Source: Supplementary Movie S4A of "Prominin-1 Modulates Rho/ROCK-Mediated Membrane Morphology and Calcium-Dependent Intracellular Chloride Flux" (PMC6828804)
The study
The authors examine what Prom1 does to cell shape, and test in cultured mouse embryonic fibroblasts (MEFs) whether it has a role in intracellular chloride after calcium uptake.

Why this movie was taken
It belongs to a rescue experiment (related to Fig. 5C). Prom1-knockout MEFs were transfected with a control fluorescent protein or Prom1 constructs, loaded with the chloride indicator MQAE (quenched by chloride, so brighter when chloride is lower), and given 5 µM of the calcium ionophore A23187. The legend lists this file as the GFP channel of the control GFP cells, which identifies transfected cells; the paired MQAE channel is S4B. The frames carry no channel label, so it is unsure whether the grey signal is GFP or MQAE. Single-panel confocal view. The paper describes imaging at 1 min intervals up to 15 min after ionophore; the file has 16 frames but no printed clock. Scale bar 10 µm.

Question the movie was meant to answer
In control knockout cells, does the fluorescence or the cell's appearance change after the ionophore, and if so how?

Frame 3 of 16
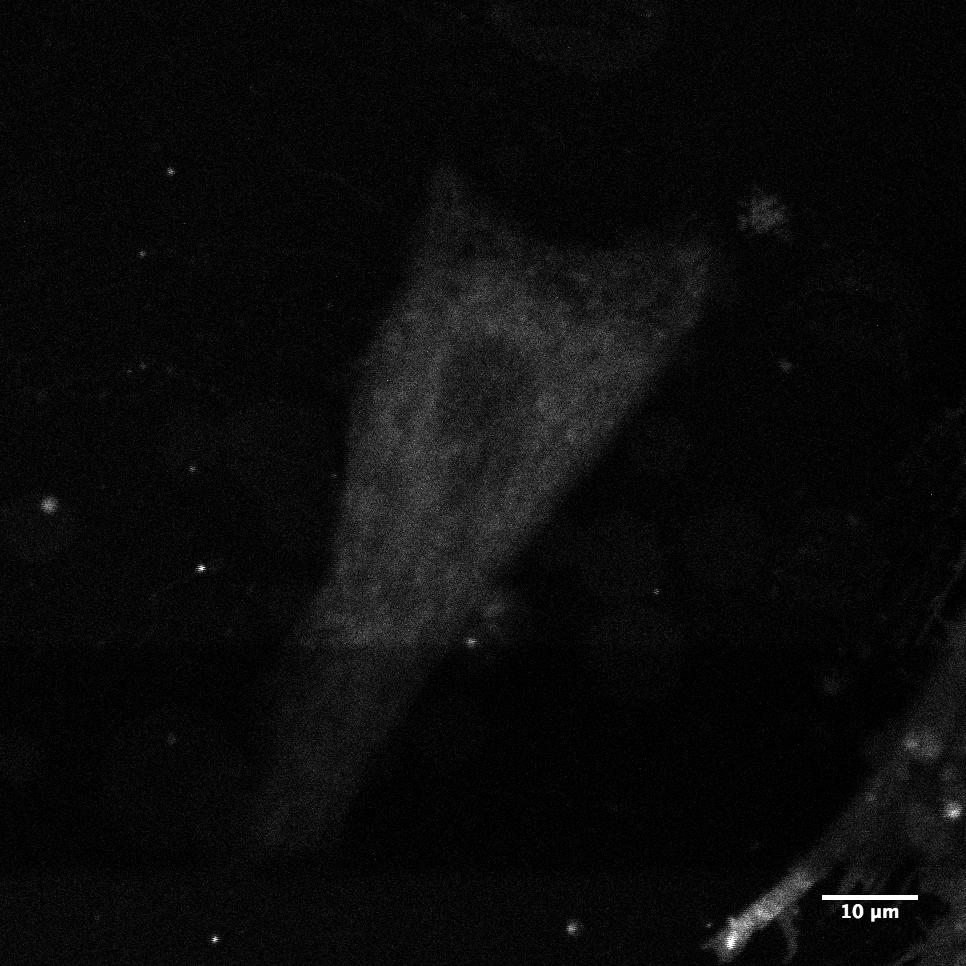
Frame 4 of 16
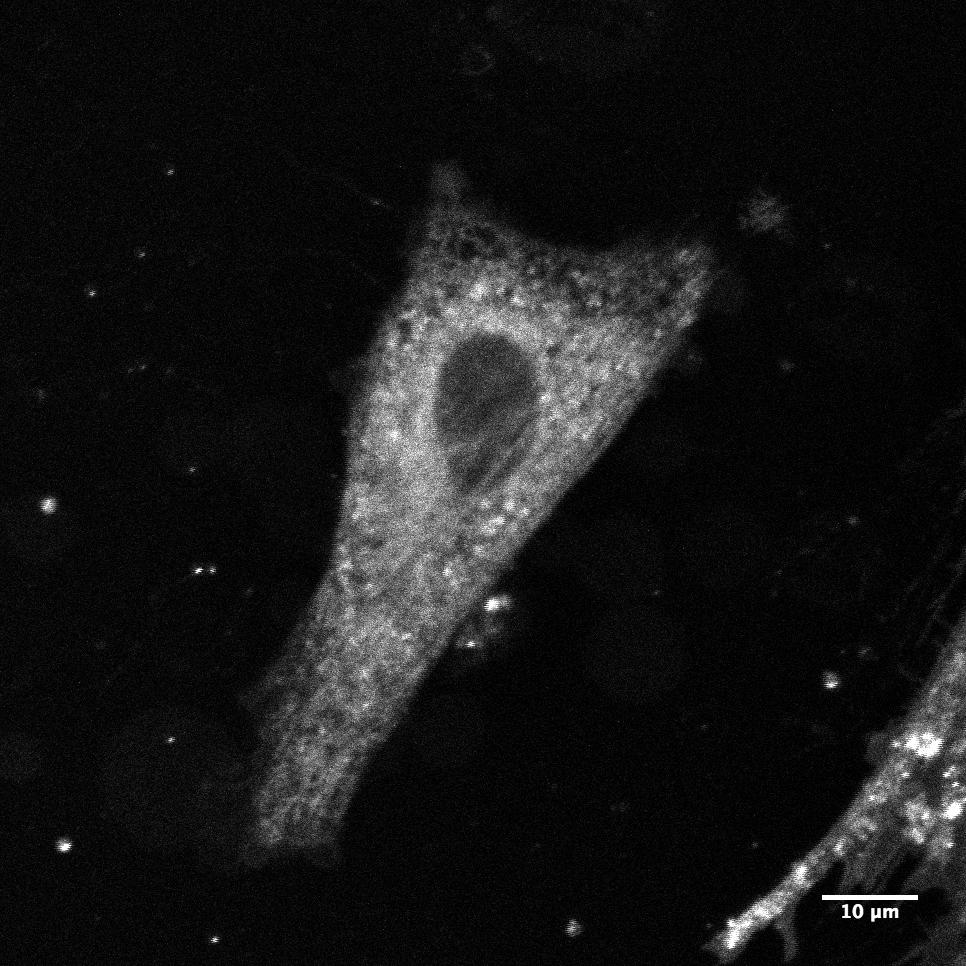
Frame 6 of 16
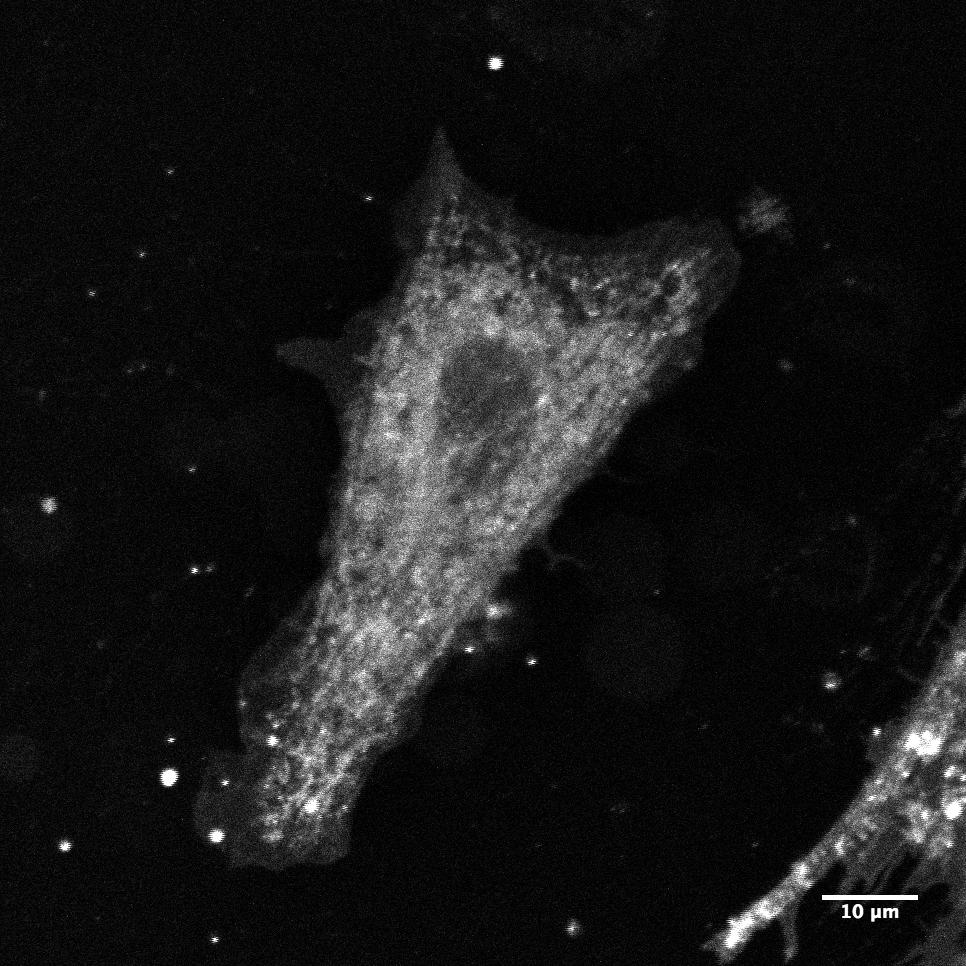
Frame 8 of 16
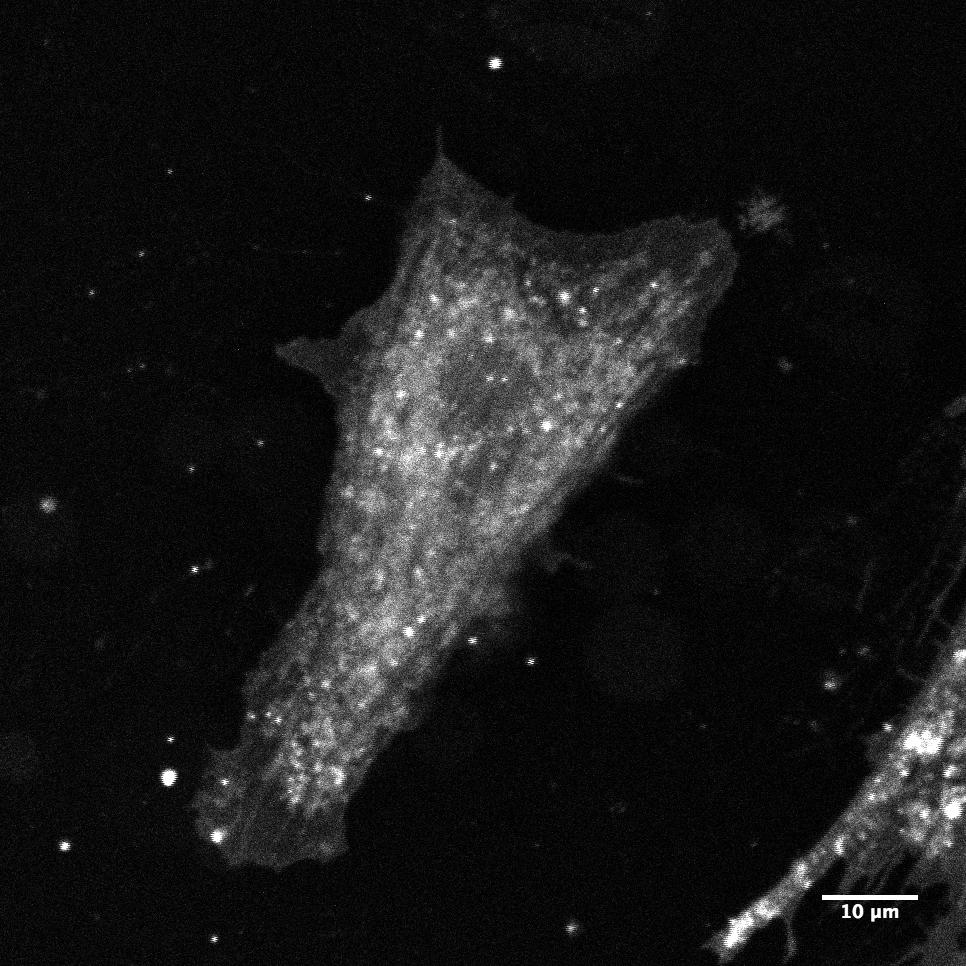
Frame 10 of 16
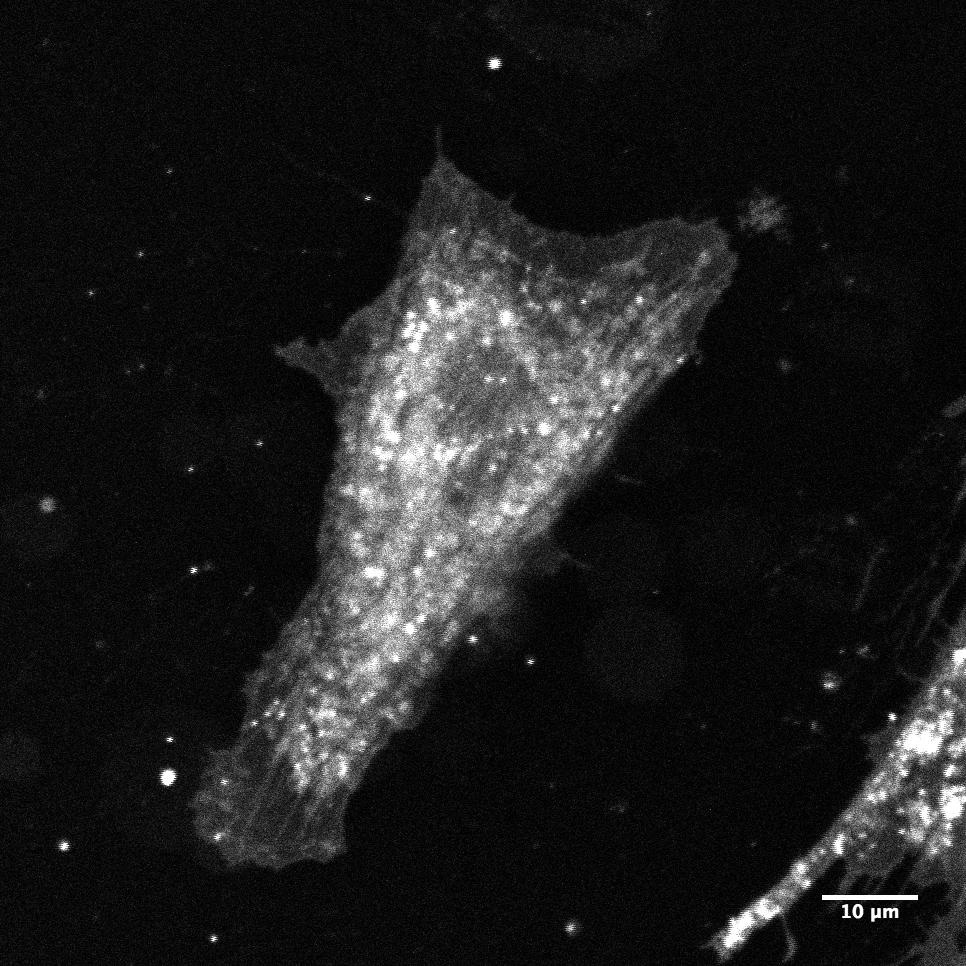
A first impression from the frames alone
Thin sheets spread at several separated sites, including the tail, within one interval and after the MQAE jump. The cell pushes out organelle-poor sheets at both corners, beside the nucleus and around the tail between frames 5 and 6. Contraction or rounding would be an ordinary outcome of ionophore. The spreading is not polarised, since the tail gains a fan-shaped sheet like the corners, and it follows the frame 4 brightening by about two frames. A delayed, cell-wide trigger is inferred, such as Rac activation, calcium-driven exocytosis adding membrane, or a drop in cortical tension. Prom1 is not needed for it. The earlier note that GFP reaches the same margins, together with steady substrate specks, argues against focus alone.

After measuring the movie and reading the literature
Blebbing fibroblast edge flattens abruptly into thin sheets
A few minutes after a calcium ionophore was given, one of six cells checked, a Prom1-knockout fibroblast, swapped round blebs on its edge for thin flat sheets at several places, mostly within one frame; whether the ionophore caused this is untested.

Cause first: no vehicle, calcium-free, actin, calcium or z-stack data exist in the movies opened, so the trigger is untested, and the one test that could be run went against a general response. An abrupt step occurs in 1 of 6 cells checked: not in the neighbour in the same field, nor in four other main cells, one wild type, one knockout and two rescue cells.

In this one cell the sheets are real. Between frames 5 and 6 it gains thin margin at its upper corners, beside the nucleus and at the tail. Grey is MQAE and green is GFP; the legend's order is swapped. GFP outline area goes from 1644 to 1781 µm², with 161 gained and 23 lost, and then holds. The flap goes from background to 17% of core MQAE and from 1% to 46% of core GFP. The MQAE area step is less secure, 4-15% depending on threshold.

Focus is unlikely to explain it. Several sharp substrate specks are unchanged from frame 5 to 6, and in frames 2-3 nuclear contrast was close to that after spreading while the flap was absent. A few specks and the nuclear contrast do shift over frames 5-7, so a small focus change is not excluded.

Three results narrow the first reading. GFP shows round blebs in frame 1, more in frames 3-5, replaced by smooth sheets at frame 6. The change is not confined to one interval: 75 µm² was gained at 4→5, 46 at 6→7, and the tail fills over frames 6-8. Some of it is re-occupation: the upper-right corner held GFP in frames 1-2 and then emptied, and the left tail fan grows into a faint patch present in frame 1.

The two-frame delay is weak, because frames 2-3 contain mid-scan intensity steps and three other movies are disturbed at frame 2, probably by ionophore addition (inference). That Prom1 is not needed is shown for this single knockout cell only.

The nearest known biology is the calcium-mediated actin reset: cortical actin is lost, then protrusions start as it returns (PMC5140269). Calcium-driven membrane expansion in MEFs is faster and not sheet-like (PMC8371123). Spontaneous or handling-related blebbing and re-spreading is almost as likely as an ionophore effect.

Supplementary Fig. 7A displays this cell and the shape change is visible there, but the passages I read do not mention it and no shape measure is plotted. I rate it a genuine one-cell event, a new case of a known kind, of modest interest.

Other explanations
1. Focus shift revealing sheets that were already there. Against: most well-fitted specks unchanged at 5→6; sheets absent in both channels although GFP core was brighter in frames 3-5 than in 6; substrate traces in focus in frames 2-5. For: nuclear contrast changes over 5-7, some specks change, no z-stack. 0.06.

2. Handling, medium flow, or spontaneous blebbing and re-spreading without calcium. For: mid-scan intensity steps in frames 2-3; frame-2 disturbance in S3B, S4D and S4F; blebs in frame 1; upper-right corner occupied in frame 1 and then refilled; other cells unaffected; no vehicle movie opened. Against: comes within minutes of ionophore. 0.4.

3. Calcium-driven membrane addition (TMEM16F/dynamin reservoirs, lysosomal exocytosis). For: calcium expands plasma membrane in MEFs. Against: takes 5-30 s, is measured by capacitance and opens invaginations, not sheets. 0.12 as main driver.

4. Osmotic or chloride-linked volume change. For: blebs and the MQAE rise come first. Against: sheets are local and the neighbour does not step. 0.1.

5. Rac as actuator fits several of these; untestable here.

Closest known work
Nearest: PMC5140269 (opened; calcium-mediated actin reset). Same: raised calcium removes cortical actin within about 60 s in many cell types; MCF-7 cells start basal protrusions as the reset ends, lasting up to 1 h at free edges; lamellipodia follow in podocytes. Differs: spreading was shown after ATP or ablation, not A23187 in MEFs, and no bleb phase appears in the parts I read. Left as new: one MEF in which marginal blebs are replaced by sheets after A23187.

PMC8371123 (opened): calcium expands plasma membrane by over 50%, including in MEFs; seconds, capacitance, invaginations rather than sheets.

PMC6345885 (opened): ionomycin membrane expansion then shedding in Jurkat cells; no adherent spreading in the passages read.

PMC4773234 (opened): blebs with lamellipodia at the leading edge of mesenchymal precursors; no ionophore in the passages read.

Abstracts only, not opened: PMC3989058 (blebs in migration), PMC439782 (calcium-triggered lysosomal exocytosis in MEFs), PMC11974816 (TRPV4 calcium and lamellipodia).

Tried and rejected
Focus or drift as the whole cause: rejected on most speck fits, the flap in frames 2-3, and agreement of two channels, though a small focus change over frames 5-7 is not excluded. Brightening or threshold effect: rejected, as GFP core falls 144→126 while area rises and sheet/core ratios jump from near zero. MQAE area alone was judged unsafe, since the step ranges from 4 to 15% with threshold. 'Two frames after the MQAE jump' as a causal delay: not accepted, since frames 2-3 hold intensity steps and defocus, and GFP also jumps at frame 3. 'All new ground': rejected for the upper-right corner and left tail. Repeat in other movies: sought, not found, but those curves are confounded by focus and brightness, some cells are cut by the frame, and two are membrane-protein channels, so modest spreading could be missed.

